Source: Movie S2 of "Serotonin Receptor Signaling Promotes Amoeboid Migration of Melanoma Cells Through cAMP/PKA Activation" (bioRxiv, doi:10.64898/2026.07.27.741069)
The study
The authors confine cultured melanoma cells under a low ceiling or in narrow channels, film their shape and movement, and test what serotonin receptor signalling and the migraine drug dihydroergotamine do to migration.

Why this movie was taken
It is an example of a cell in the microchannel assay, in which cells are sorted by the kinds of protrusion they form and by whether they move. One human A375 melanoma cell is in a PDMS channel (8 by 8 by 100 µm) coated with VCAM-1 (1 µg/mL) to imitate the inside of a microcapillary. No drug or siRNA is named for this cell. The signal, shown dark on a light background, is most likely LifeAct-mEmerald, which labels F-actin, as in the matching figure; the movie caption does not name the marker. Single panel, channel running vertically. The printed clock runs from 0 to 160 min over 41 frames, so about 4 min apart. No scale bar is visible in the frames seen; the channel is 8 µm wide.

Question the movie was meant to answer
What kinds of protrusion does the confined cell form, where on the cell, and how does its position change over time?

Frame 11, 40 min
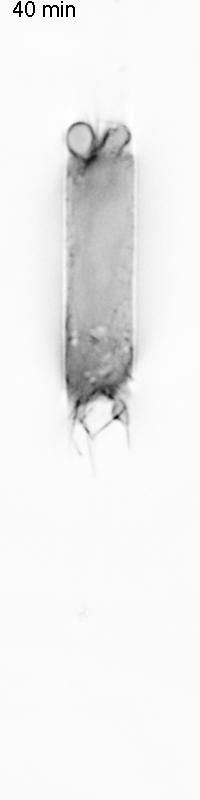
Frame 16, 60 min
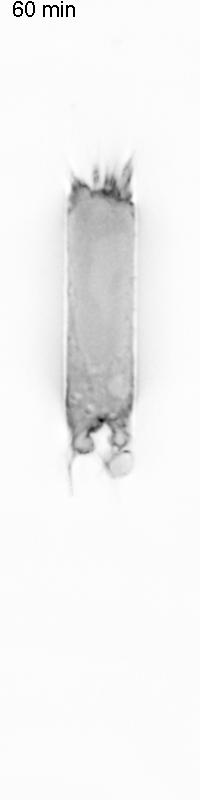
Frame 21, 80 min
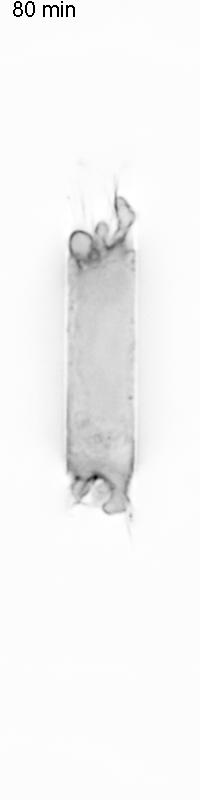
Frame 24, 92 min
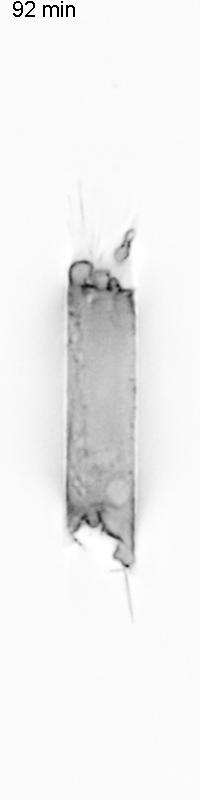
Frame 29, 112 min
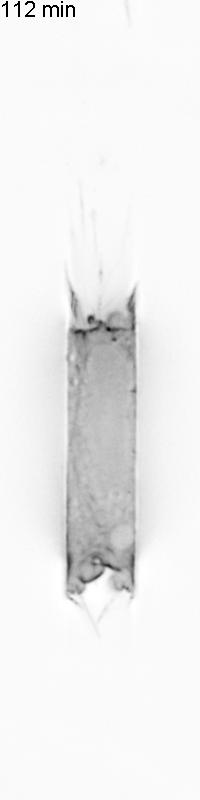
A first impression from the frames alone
Wall-side pale vesicles seem to stay fixed to the channel while the cell moves past them. Seen: from frame 11 to 15 a small pale spot against one wall stays at nearly the same channel position, while pale vesicles in the middle of the cell move forward by very roughly 3 µm. From frame 27 to 29 a pair of pale spots along the same wall again hardly shifts while the rear edge advances about 2 to 3 µm toward them. They move forward by frame 30. Inference: the wall-side cortex or the organelles tied to it may be held to the wall while the core slides forward, then released or dragged by the arriving rear. The blebs give no direct readout of force coupling, but this internal shear might, and it would fit cortical flow opposite to movement with little slip at the wall. The notes list cortical flow only as a possibility. Caution: spot identity across 4-min frames is not certain, and stationary folds or wall features could mimic vesicles.

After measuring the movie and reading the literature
One or two wall-side spots stay put
In one melanoma cell crawling down a narrow channel, one pale spot beside one wall held its place for about 16 minutes while the cell slid past, and a second pair probably did so for about 12 minutes, but most wall-side spots did not and the spots cannot be identified.

A cell that crawls by gripping its surroundings must let its interior move past the grip. The first reader thought this could be seen inside a melanoma cell in a channel: pale spots beside one wall stay still while spots in the middle move on.

The tests of that mechanism cannot be run here. There is one cell, no adhesion or membrane marker, no uncoated channel and four minutes between frames.

What can be tested mostly speaks against a general effect. I matched every pale spot found inside the cell to the three frames before and after it. At the left wall 4 of 182 detections were still, all from one event; at the right wall 0 of 126; in the interior 3 of 317. More left-wall detections, 6, moved forward at 7 pixels per frame. Taken together, wall spots shift forward about as interior spots do, and zero-speed tracks are no commoner at the left wall than tracks at forward speeds. An apparent zero shift in the outermost bands is worthless, because a band outside the cell shows it too.

The one event is nonetheless real enough to describe. In frames 11 to 15 a left-wall spot sits at y 342, 341, 338, 340 and 335, while a midline spot goes from 329 to about 356, some 3 µm. The cell averages 1.2 µm per frame. The match holds in 6 of 6 neighbouring frames, or 5 of 6 if the template is moved one pixel, and a backward-motion control gives 1 of 625.

A second event is weaker. In frames 27 to 29, probably from 26, two left-wall spots stay near y 359 and 380 while the rear comes 1.3 µm closer. The blind scan could not recover so short an event. The later forward move at frame 30 is ambiguous. The spots do not remain after the cell has gone, so they are not marks on the wall.

My guess, untested, is that a few structures beside wall attachments stay put, as expected of an adhesive cell in a VCAM-1 channel. They lie beside dark actin strands by eye. Vesicles, folds and small gaps cannot be told apart, nor static adhesion from backward cortical flow.

The paper shows this cell at 40-minute steps (Fig. 2C); I found no mention of the matter in the passages searched. The nearest opened paper reports wall-stationary actin foci in moving, channel-confined Dictyostelium, and the same laboratory described adhesions in blebbing A375-M2 cells in channels. This is at most a small, thinly sampled case of that kind.

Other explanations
1. Medium-filled gaps or membrane folds between cell and wall, or gaps in cortical actin, not vesicles (about 25%). For: next to the bright wall edge, elongated, flanked by dark actin; brightness 202-229 lies between cytoplasm (167-209) and empty channel (250-253), which does not separate a gap from a blurred vesicle.
2. Chance linking of different spots (about 20% overall; less for event 1, more for event 2). For: selection after looking; event 2 not recovered blind; event 1 depends slightly on template centre. Against: backward control 1 of 625 versus 4 of 182, though those 4 are not independent.
3. Fixed wall marks, drift or repeated frames (under 5%). Against: checks. The zero-shift correlation in the outermost wall bands is not evidence, since a band outside the cell (x 58-64) also peaks at zero.
4. Rearward cortical flow at cell speed (about 5-10%): in position data it looks the same as a cortex held by static adhesion.

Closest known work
Nearest, opened (passages): PMC4262208. Dictyostelium in 10 µm wide channels: wall-attached actin foci stay fixed to the wall while the cell moves, by lab-frame kymograph, mean life about 10 s; it also cites neutrophil FRAP showing a wall-stationary adherent network. Same: wall-side structure still while the cell advances. Differs: actin-rich foci rather than pale spots, amoeba, seconds rather than minutes. Left as new: only that one pale spot, perhaps three, in one melanoma cell behave likewise for 12-16 min.
PMC8423822, opened (passages): same laboratory, A375-M2 in 8 µm PDMS channels with fibronectin; focal adhesions even in blebbing cells. A source of wall anchoring; no stationary vesicles in the passages read.
PMC12849310, abstract only: detached Dictyostelium, cortical actin flows while membrane and surface particles do not move, a caution against reading spots as cortex.
PMC8253594, PMC11068741, abstracts only: leader-bleb cortical flow; monocytes in VCAM-1 channels move with rear myosin contraction.

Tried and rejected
Fixed-band kymographs: confused by edge contrast. Band cross-correlation: outer bands peak at 0-4 px, but so does the band outside the cell. Longer lags lose correlation. Joining event 1 to the frame 24-29 spots as one long-lived site: no continuous track in frames 17-23. Right wall: frame 11 and 15 templates scatter and 0 of 126 still. A still chain near the rear in frames 13-16: a template on a nearby spot in frame 12 scattered; not confirmed. Literature searches for adhesion-held organelles gave no match.

